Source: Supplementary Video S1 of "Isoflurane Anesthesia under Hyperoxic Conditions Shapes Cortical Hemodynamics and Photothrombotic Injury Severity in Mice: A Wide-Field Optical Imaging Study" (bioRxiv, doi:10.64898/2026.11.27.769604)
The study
The authors use wide-field optical imaging through a chronic cranial window in male C57BL/6 mice to ask how isoflurane given in oxygen affects blood signals in the intact cortex and the outcome of a light-induced cortical injury.

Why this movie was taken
It compares spontaneous activity, without stimulation, in the two conditions. Left map: isoflurane (nominally 1.5% in 98.5% oxygen). Right map: awake, head-fixed. The text places it with the intact-cortex recordings made before injury. Colour is the normalized change in total hemoglobin (label dcHbT), calculated from light scattered at 505 and 656 nm; no genetic indicator is used. Both maps share one scale, dark blue (-1) through green (0) to dark red (+1). Data are linearly detrended, low-pass filtered at 0.4 Hz and spatially smoothed. Black lines appear to be atlas region borders; regions and orientation are not labelled. Playback is real time, with a clock from 0 to 59.88 s; effective acquisition was 16.67 frames/s per wavelength. No scale bar.

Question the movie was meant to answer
How is the spontaneous total hemoglobin signal organized in space and time across the cortex in each condition, and do the two conditions differ?

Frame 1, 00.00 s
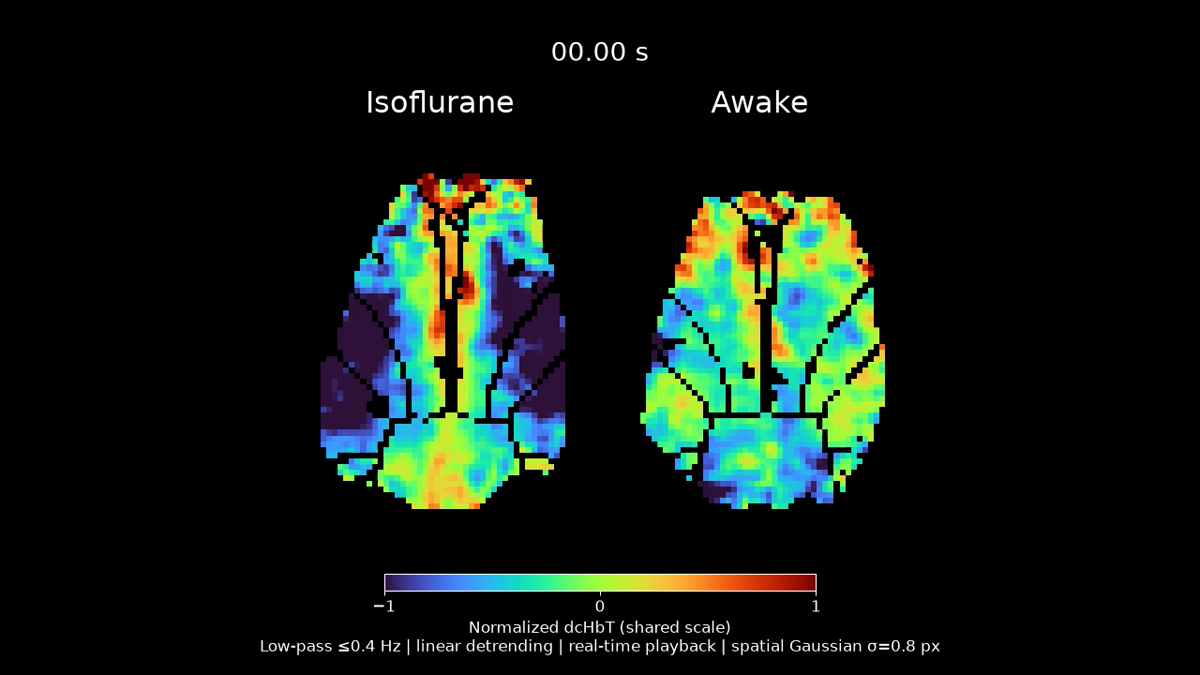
The system is the blood supply of the intact mouse cortex. Pial arteries feed penetrating arterioles and a capillary bed, and veins drain the surface, many toward the large sinus along the midline. Total hemoglobin tracks local blood volume: when arteriolar smooth muscle relaxes, more red cells fill the tissue beneath each point. In other work, resting volume fluctuates with neural activity, arousal and movement through neurovascular coupling, and with the arterioles' own slow vasomotion near 0.1 Hz. Isoflurane dilates vessels and synchronizes cortical activity, so the comparison probes whether it reorganizes these fluctuations.

At this moment the anesthetized cortex is in a broad, bilateral low-volume phase. Lateral territories of both hemispheres sit at the bottom of the scale, while tissue along the midline is near or above its reference, with focal highs beside it. The rough mirror symmetry suggests a shared drive, probably neural or systemic, rather than independent local vessels. The awake cortex is patchier and mostly closer to zero, with small highs and lows interspersed, although the large territory that spans its midline is broadly low. The tapered end is probably frontal, which would put that territory at the back. Because values are normalized changes, the lateral lows do not mean that isoflurane leaves less blood there overall, and one grainy instant at the edge of a filtered, detrended record cannot establish a lasting difference.

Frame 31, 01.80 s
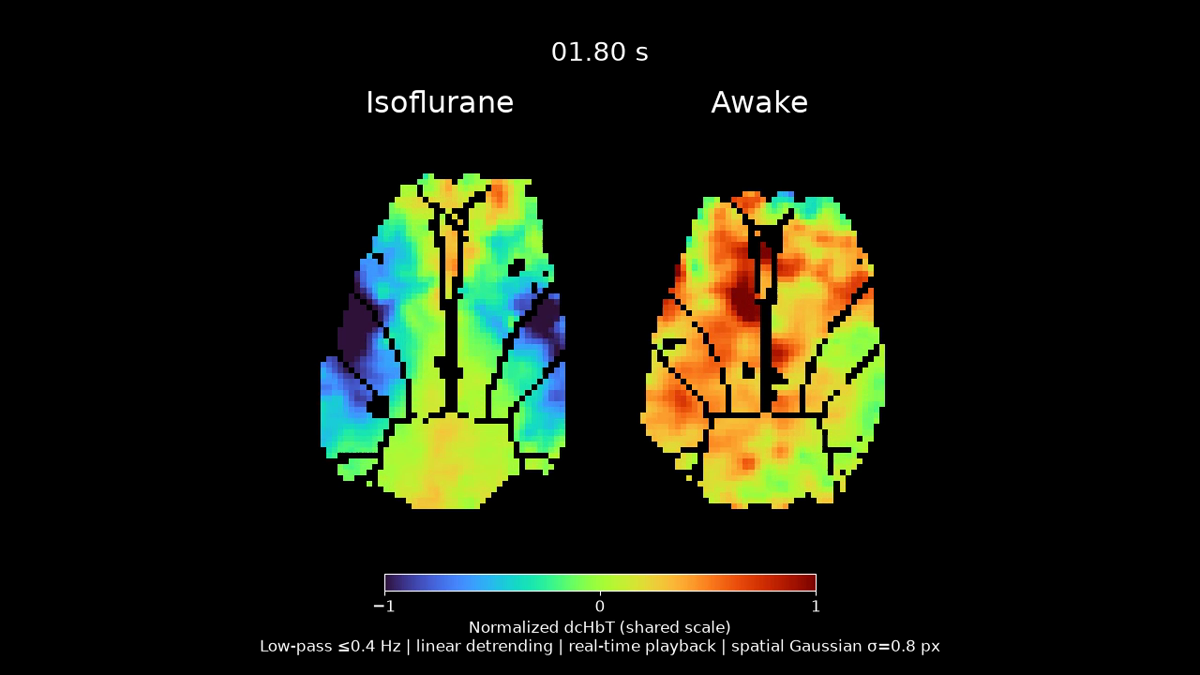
The anesthetized cortex is refilling with blood after a shared bilateral trough. Its lateral territories stay at or below the bottom of the scale for over a second, then recover quickly by 1.80 s on both sides, leaving the deepest lows in a mid-lateral pocket of each hemisphere. That order suggests arterioles dilating over much of the lateral cortex almost together, probably after a synchronized neural burst or a vasomotor swing; neither is measured here. The midline territory at one end moves the other way, rising and then easing toward zero as the lateral cortex refills, so this is not a uniform whole-brain pressure pulse. Redistribution or delayed venous filling could contribute.

The awake cortex gains volume more gradually and in patches, strongest beside the midline and unequal between hemispheres, consistent with mixed local and arousal-related drives. The early focal highs beside the anesthetized midline faded within about 0.6 s, so they were not a stable feature.

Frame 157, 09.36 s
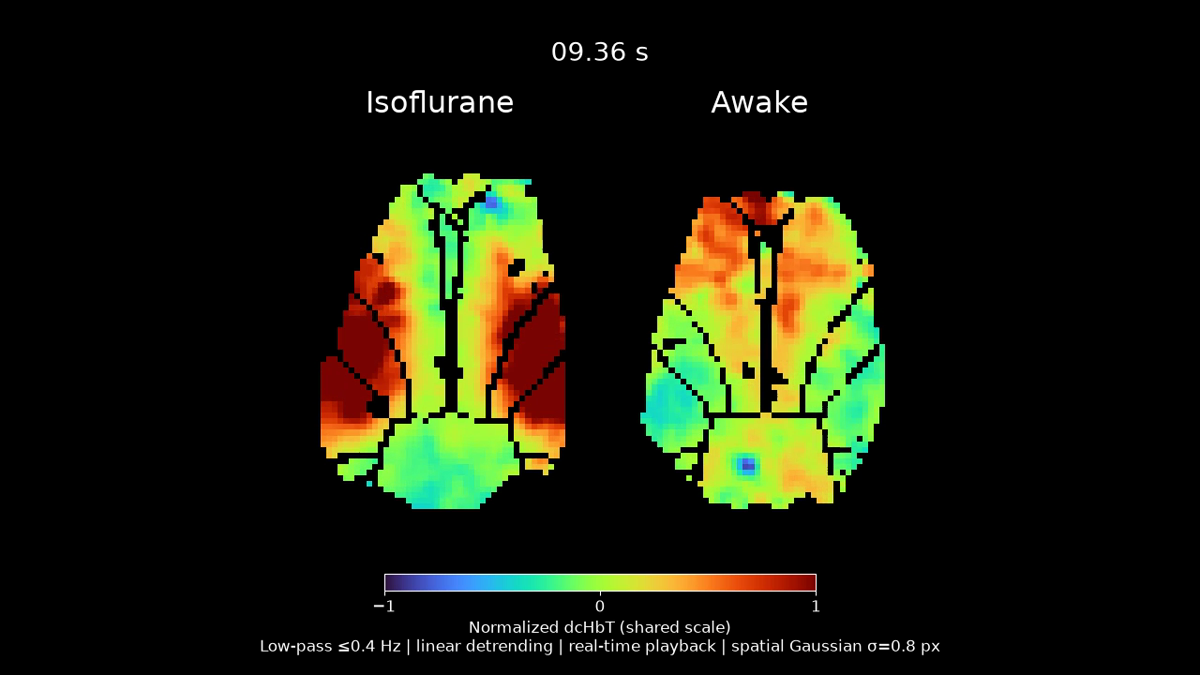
The anesthetized lateral cortex is swinging repeatedly between low and high blood volume, largely together in both hemispheres. The outer rim midway along it peaks at 2.8 s, falls by 4.3 s, fills strongly by 6.1 s, empties again by about 8 s and is full once more at 9.36 s. The zone nearest the large midline territory dips less, and in one hemisphere it stays well above reference from about 6 s, so a slower, vasomotion-like component may lie under these 3-4 s swings. In isoflurane-anesthetized rats, cortical bursts recur about 24 times a minute and are largely mirrored between hemispheres (PMC7835516); similar bursts could drive the faster swings through arteriolar dilation, though neural activity is not recorded here. Ordinary breaths are too fast: mice on 1% isoflurane take about 130 a minute (PMC6737457), far above the 0.4 Hz filter. Slower pressure changes or slight brain motion could contribute. The large midline territory moves oppositely with smaller amplitude. At 8.16 s the far end of the lateral cortex is low while the near end, mainly in one hemisphere, is still full.

The awake cortex also fluctuates broadly: lateral volume falls while midline volume stays high, much of the cortex refills by 8.16 s, and lateral tissue then drains again first. Its patterns are more changeable and usually less extreme, probably reflecting mixed arousal, movement and local drives.

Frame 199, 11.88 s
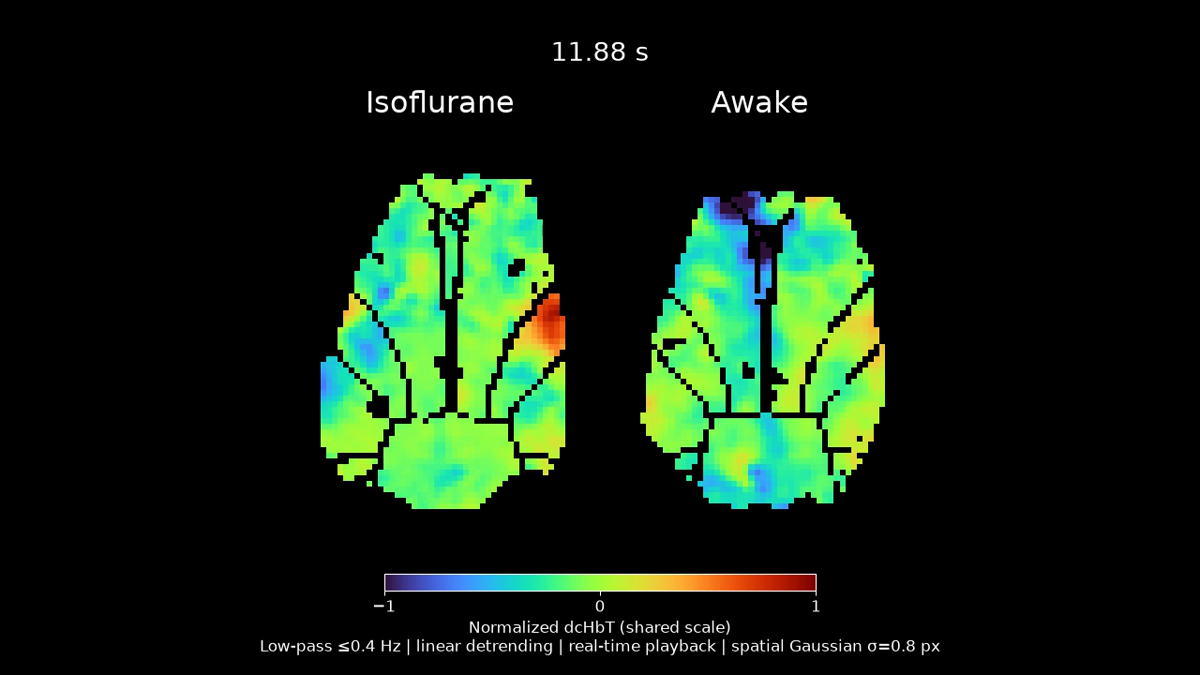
The anesthetized lateral cortex holds its high blood volume for about another second, then empties in both hemispheres. Volume falls mostly between 10.56 and 11.52 s, first on the side facing the midline and near the large midline territory; the outer rim empties last, and one hemisphere keeps a full pocket at 11.88 s. The graded retreat suggests that arterioles regain tone and veins drain at different times under a shared drive, though the 0.4 Hz filter limits how sharply timing can be read. A narrow midline strip at the other end dips while the lateral cortex is full, then recovers, extending the opposing pattern; the large midline territory barely changes.

The awake cortex fluctuates in sequence: lateral volume falls on both sides until about 10.56 s, then recovers as midline tissue at the end opposite the large territory drops to the scale floor, mainly in one hemisphere. "Less extreme" therefore does not hold everywhere. Arousal, movement or large-vein effects could contribute.

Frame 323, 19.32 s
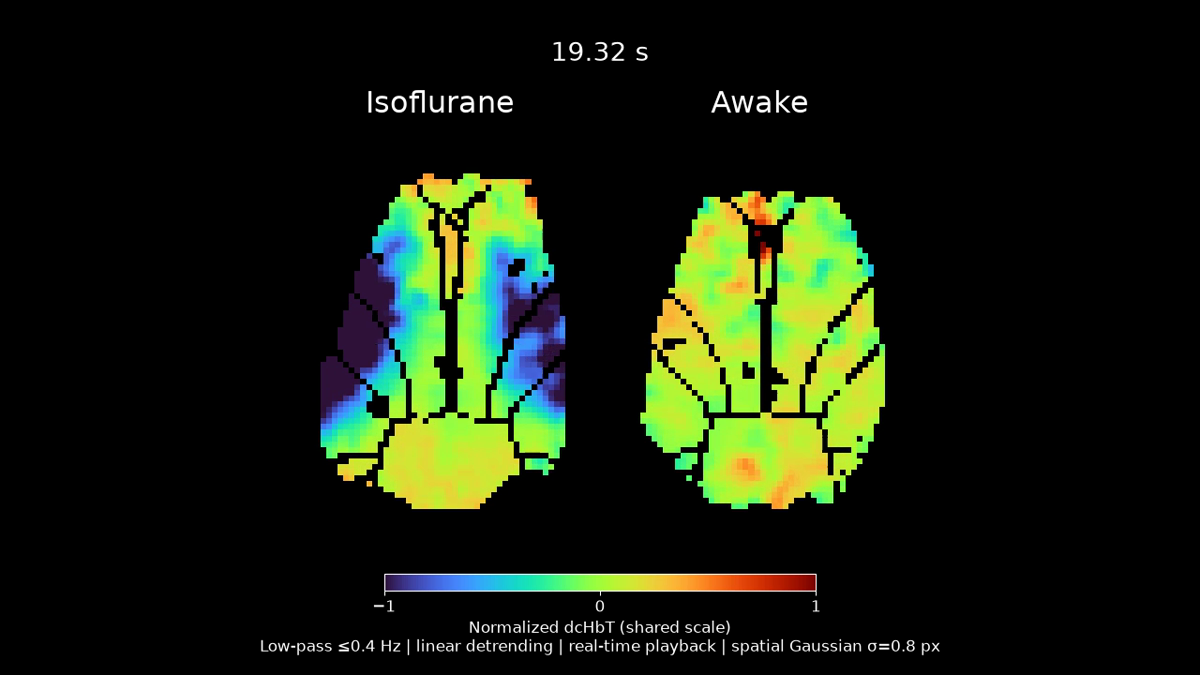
The anesthetized lateral cortex refills with blood in both hemispheres by 13.20 s, stays near the top of the scale through 14.40 s, then empties in two stages. Volume first retreats from the part nearest the large midline territory, leaving full pockets farther along both outer rims at 18.00 s. By 19.32 s even those pockets fall, and lateral cortex is at or near the floor, more completely in one hemisphere. The first stage fits arterioles regaining tone at different times. The second, near the filter's speed limit, is fast for constriction alone, so a venous pressure change or slight brain motion is a serious alternative. The midline strip and large midline territory run slightly low, then rise as the lateral cortex empties, strengthening the opposing pattern. This swing takes about 6 s from full to empty, longer than the earlier 3-4 s cycles, so fast and slow components overlap; the slow one lies nearer the range of vasomotion.

The awake lateral cortex also fills bilaterally, but moderately, so symmetry is not unique to isoflurane. Its far midline tissue stays low for seconds, then turns high. A spot in the large territory repeatedly refills, probably a local vessel.

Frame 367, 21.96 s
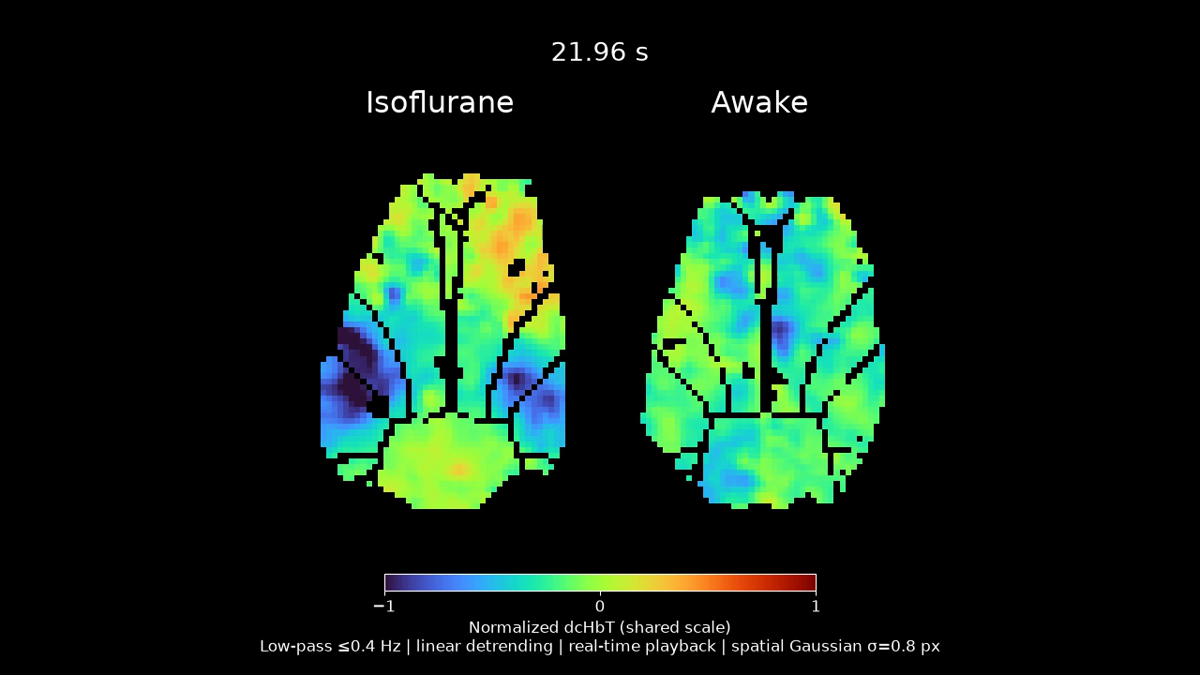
The anesthetized lateral cortex reaches a deep bilateral trough by about 20.2 s, then refills in a staggered order. Blood returns first at the end farthest from the large midline territory and earlier in one hemisphere, which is above reference there by 21.96 s. The part nearest the large territory stays low, most deeply in the opposite hemisphere. In the previous swing this same part emptied first, so a single one-way wave does not explain both phases; its arterioles may recover more slowly, or its trough may be deeper, hidden by the clipped scale. This regional, asymmetric recovery weakens a uniform pressure change as the sole cause. The midline strip peaks during the trough and falls during refilling, as does the large territory more weakly, again supporting the opposing pattern.

The awake cortex fills moderately until about 20.2 s, while far-midline tissue drops first; volume then falls across most of the cortex, including one half of the large territory. Midline and lateral tissue thus end up falling together, probably reflecting a shared arousal or systemic drive.

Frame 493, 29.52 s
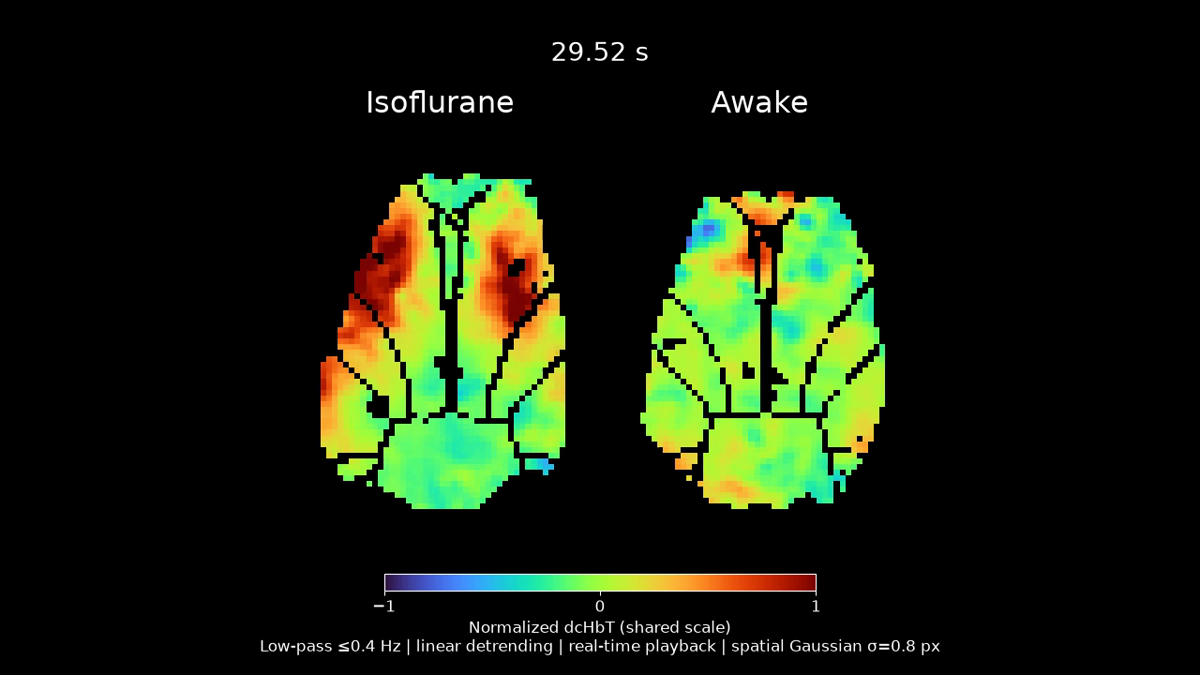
The anesthetized lateral cortex now behaves as two vascular zones. The zone farther from the large midline territory fills in both hemispheres, reaches the top of the scale by 24.48 s and stays high through 29.52 s, while the outer rim where the zones meet eases to near reference at 27.00 s. The zone nearer that territory refills partly, empties again by 25.68 s while its neighbour is full, then fills by 28.32 s and fades. So slow arteriolar recovery alone, my earlier suggestion, does not explain it; separate arterial supply or local neural drive is more likely, and a uniform pressure pulse less so. The midline strip dips at the first peak but stays near zero at the second, so its opposition to the lateral cortex is not fixed.

The awake cortex first dips further, its large midline territory reaching about half-scale below reference near 22.7 s. It then fills broadly by about 24 s, falls by 25.68 s and recovers unevenly, outer rims first, while the large territory sinks again near 27 s. That territory swings far more than the anesthetized one, suggesting a widely shared arousal, movement or systemic drive. By 29.52 s, far-midline tissue refills locally.

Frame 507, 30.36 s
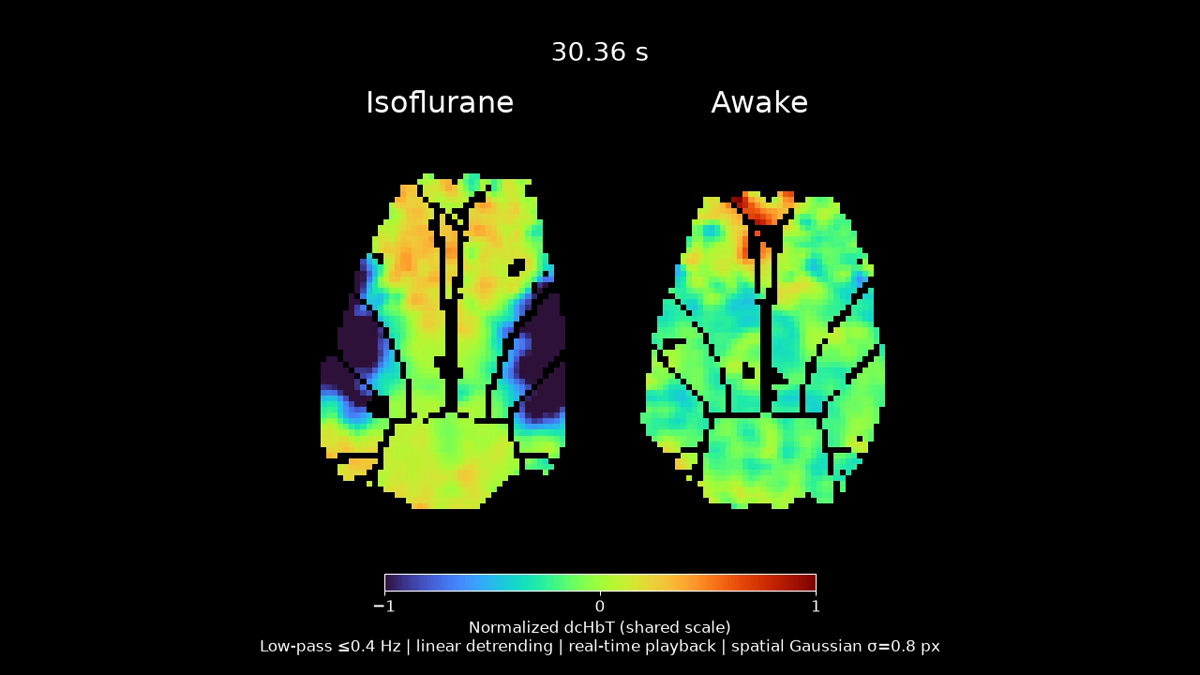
The anesthetized lateral cortex loses blood-volume signal abruptly, most completely along the outer rims where the near and far zones meet. These go from raised to the scale floor in both hemispheres within about 0.8 s. The near zone itself follows unevenly, deeper in the hemisphere that leads slightly. The rest of the far zone only relaxes from its peak to modestly raised, so the two zones differ again. Meanwhile the midline strip and large territory rise slightly, restoring the opposing pattern.

This collapse runs at the filter's speed limit, so the true event may be faster still, and it is probably too fast for arteriolar constriction alone. A venous pressure change, or brain motion acting mainly on the curved lateral cortex, therefore deserves as much weight as separate arterial supply or neural drive.

The awake cortex drains gently and broadly, including its large territory, while far-midline tissue at the very end fills further. Its fall is much shallower, so the conditions differ strongly here in amplitude and sharpness.

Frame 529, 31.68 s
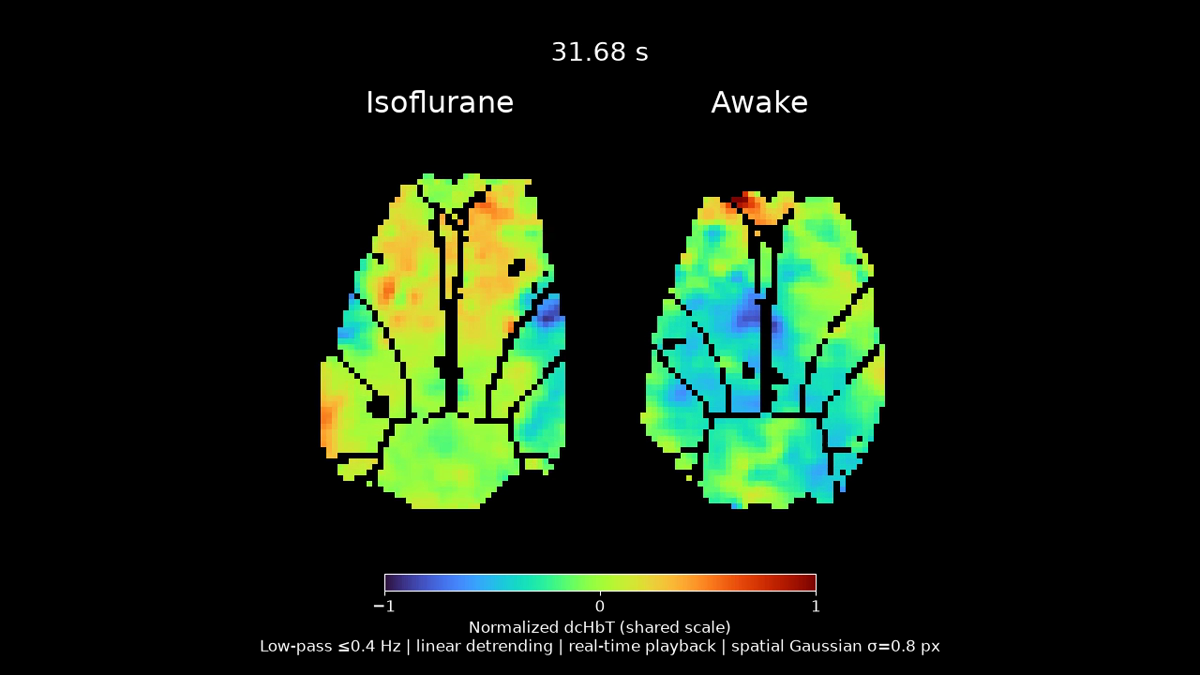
The anesthetized lateral cortex stays at its scale floor until about 31.0 s, then regains blood-volume signal in both hemispheres within about 0.7 s. Recovery starts along the inner edge and at the end nearest the large midline territory. The outer rim bordering the far zone recovers last and is still low on both sides. One hemisphere leads, with the outer edge of its near zone already above reference while the other remains low. In the 21.96 s recovery this near end lagged, so refilling has no fixed route and intrinsically slow arterioles there are unlikely. The strip between the hemispheres peaks during the trough then eases, and the large territory slips slightly, so the opposition returns weakly.

So brief a collapse and rebound fits a venous pressure change or brain motion, but arterioles are not excluded: in awake mice, cortical vessels can follow a 0.25 Hz stimulus (PMC11023696), close to this full cycle.

The awake cortex drains gradually beside the midline and more broadly in one hemisphere, while the other's outer rim rises slightly and far-midline tissue stays focally full, suggesting mixed local and shared drives.

